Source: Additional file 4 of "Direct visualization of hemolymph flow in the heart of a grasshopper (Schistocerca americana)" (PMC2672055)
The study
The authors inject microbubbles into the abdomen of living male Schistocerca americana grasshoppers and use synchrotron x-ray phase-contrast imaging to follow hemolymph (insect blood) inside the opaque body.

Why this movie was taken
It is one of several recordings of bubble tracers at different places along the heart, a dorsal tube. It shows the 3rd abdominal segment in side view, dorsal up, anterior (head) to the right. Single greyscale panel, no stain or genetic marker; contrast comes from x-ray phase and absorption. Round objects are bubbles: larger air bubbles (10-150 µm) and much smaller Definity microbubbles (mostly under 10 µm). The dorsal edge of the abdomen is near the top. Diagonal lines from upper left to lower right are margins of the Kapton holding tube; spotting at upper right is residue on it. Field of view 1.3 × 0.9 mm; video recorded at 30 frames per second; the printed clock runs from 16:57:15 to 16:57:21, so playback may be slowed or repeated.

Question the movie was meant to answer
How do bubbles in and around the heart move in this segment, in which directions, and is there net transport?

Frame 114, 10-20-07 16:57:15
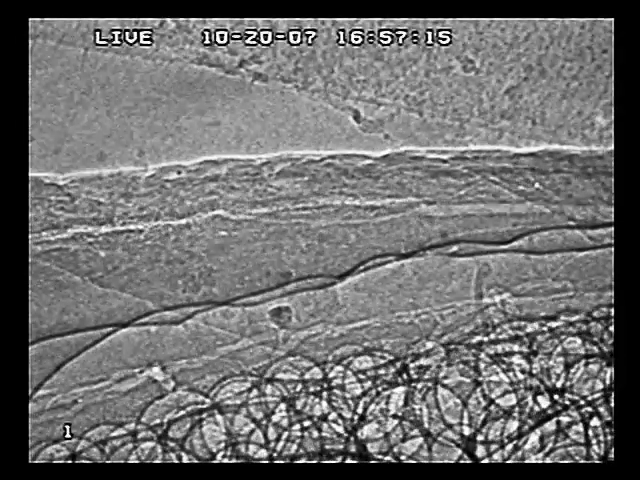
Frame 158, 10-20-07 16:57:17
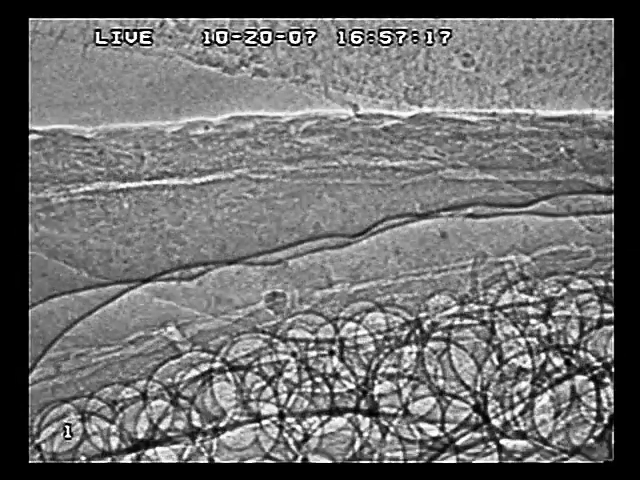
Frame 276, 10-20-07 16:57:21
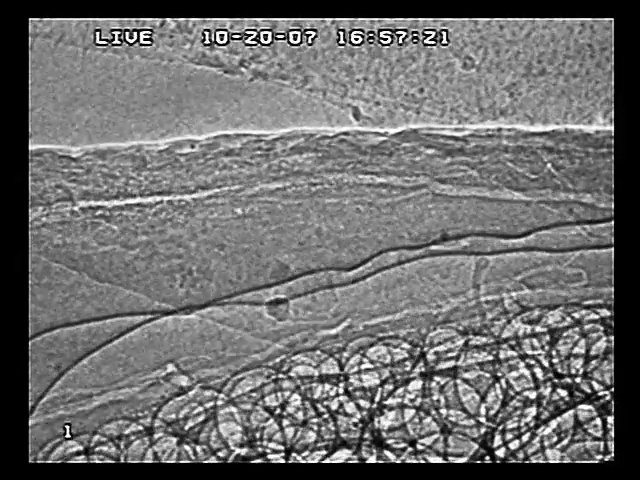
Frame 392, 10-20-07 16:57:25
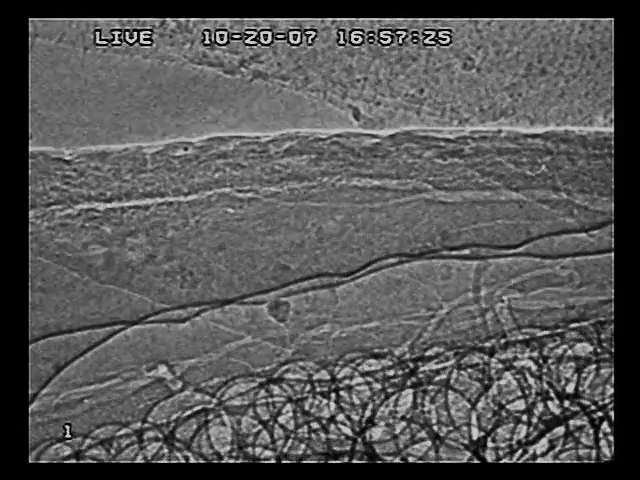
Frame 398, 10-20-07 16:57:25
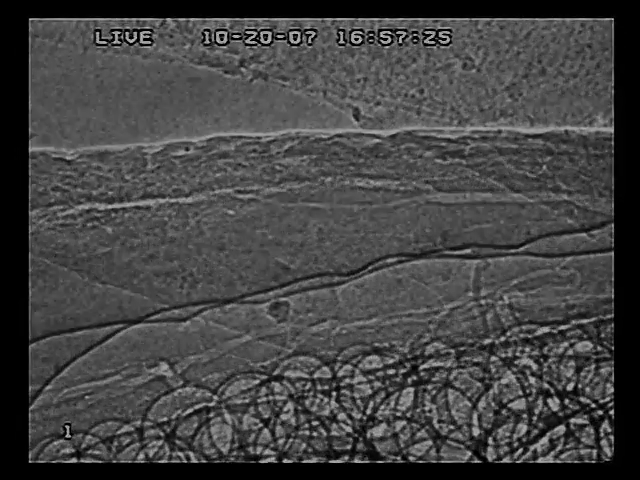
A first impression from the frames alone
The space below the lines opens while the heart band is still wide, so the retreat of the bubble mass may be active and not passively pulled. Seen: the margin is straight and dark both when the band is wide (frames 140 and 356) and when it is narrow (frames 221 and 329). Read by eye near the headward edge, the gap from lower line to margin is about 60-65 sheet pixels in those frames and about 50 in frames 114, 158, 167 and 248, roughly 30 µm more. The edge changes from scalloped bubble outlines to a taut line. Inference: a membrane tightens early in the beat and pushes the bubbles ventrally or sideways. In the textbook plan, alary muscles flatten the dorsal diaphragm and enlarge the pericardial sinus. A gut wall contraction timed with the beat is less likely but possible. This refines the passive-link explanation in the notes.

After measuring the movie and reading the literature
Grasshopper heart floor snaps straight each beat
In one x-ray video of a living grasshopper, the sheet below the heart dropped quickly and became a straight line in all eight measured beats, moving further than the air-filled structures above it, but the film cannot show whether muscle or pressure moves it.

What moves the sheet under the heart was not tested: there is no muscle recording, lesion or second view. The one available test of order went against the idea that the margin leads.

Below the grasshopper heart lies a thin sheet, the dorsal diaphragm. Injected bubbles have floated up against its underside. The reader noticed that their upper edge is sometimes scalloped and sometimes straight and dark, with a wider space between it and two dark lines above.

That is real. The straight edge appears in 8 of 8 measured beats, about every 1.2 s, scoring 45-63 against 5-22 shortly before, and is plain in raw frames. Weaker scores of 30-33 occur at other phases. The gap opens by 18-31 pixels, about 40-65 µm, in all eight. In the beat at frame 289, with the body still, the edge drops 33 pixels in eight frames while the lower line drops 8. Ventilation does not explain it: gap and cuticle height are uncorrelated.

'While the band is wide' is partly right. When the lines are most ventral, 39-83% of the opening has occurred; the gap then peaks 2-6 frames later, with the lines already rising (7 of 7 usable beats). Band width itself was not tracked.

The step to 'active' is weaker. The lines reach half-descent first in 6 of 7 usable beats and their ventral extreme first in 5 of 7, with two ties. In the full-rate replay the margin lags by about 0.13-0.17 s. Yet the margin's final drop is several times that of the lines in the cleanest beat, so simple one-to-one dragging fails too. The lines are probably gas-facing edges of tracheae or air sacs, both dark above and bright below, so the gap partly projects structures at different depths.

A second movie, S2, repeats the larger margin excursion (62 against 26 pixels), but there the margin slightly leads and the edge stays rough. Four other opened movies were not a fair test. The taut look is thus shown in one recording only.

In 3 of 8 beats heart bubbles were seen in view during the taut phase (frame 221 also in the supplied sheet); the rest were not scored. A flow-pressure cause stays open.

The source paper identifies this margin as the dorsal diaphragm, says it moves with the heartbeat, and plots its depth in other recordings. The straightening and gap are not described there. A review leaves contractile against elastic alary muscle action open. The finding is a measured detail of known diaphragm movement; active tightening is plausible, not shown.

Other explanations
1. Passive pressure or flow loading (~40%): fluid entering the dorsal compartment flattens the membrane. For: lines descend first; heart bubbles are absent at frame 355 and well inside the frame at 357-361, in the taut phase, and bubbles are also in the band at 221 and 325, so 3 of 8 beats; flow was not scored in the other 5. Against: the lines move ~8 px while the margin moves ~33 px in the cleanest beat.
2. Projection or roll making the sheet edge-on (~35% as a contributor to the straight look, not exclusive). Not the whole effect, since bubble texture below descends too. One view cannot separate it.
3. Gut contraction timed to the beat (~8%): no gut wall identified; not tested.
4. Abdominal ventilation (~3%): against it, the beat at 289 with still cuticle and gap-cuticle correlation near 0.
5. Tracking, compression or splice artefact (~2%): visible in raw frames, 8 of 8 beats.

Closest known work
Nearest, opened: PMC2672055 (source). Same margin and same dilation/compression cycle; what is left as new is the straightening, the extra gap and its order relative to the lines, in one recording. PMC10822924 (passages opened; alary muscle review): alary muscles proposed to control hemolymph inflow in diastole and to help form a dorsal diaphragm; Locusta diaphragm muscle described as suited to slow contraction; non-contractile elastic fibres offered as an alternative. The passages read give no beat-resolved diaphragm shape. PMC10036482 and PMC13287227 (word search only): no match for diaphragm. PMC5007674 (abstract only): cricket air-sac shrinkage, about ventilation. PMC2944847 (abstract only): mosquito ventral abdominal contraction; different wall.

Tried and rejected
First tracker hopped between the two dark lines; replaced by joint tracking and a profile-averaged margin. Raw kymographs mixed body and beat motion, so positions were taken relative to cuticle. Matching slow to real-time frames by pixel difference was unreliable in fast motion. Ventilation was rejected as driver. 'Margin moves before the lines' was rejected for S4. Beat 217 was dropped from order counts because its line maximum is a plateau before the beat, so the half-way time there is meaningless; this corrects my first count of 7 of 8. In S2 the margin detector saturates at x=300, so only x=450 was used. Not run: margin tracking in S3, S5, S7; flow scoring in every beat; direct band-width tracking.

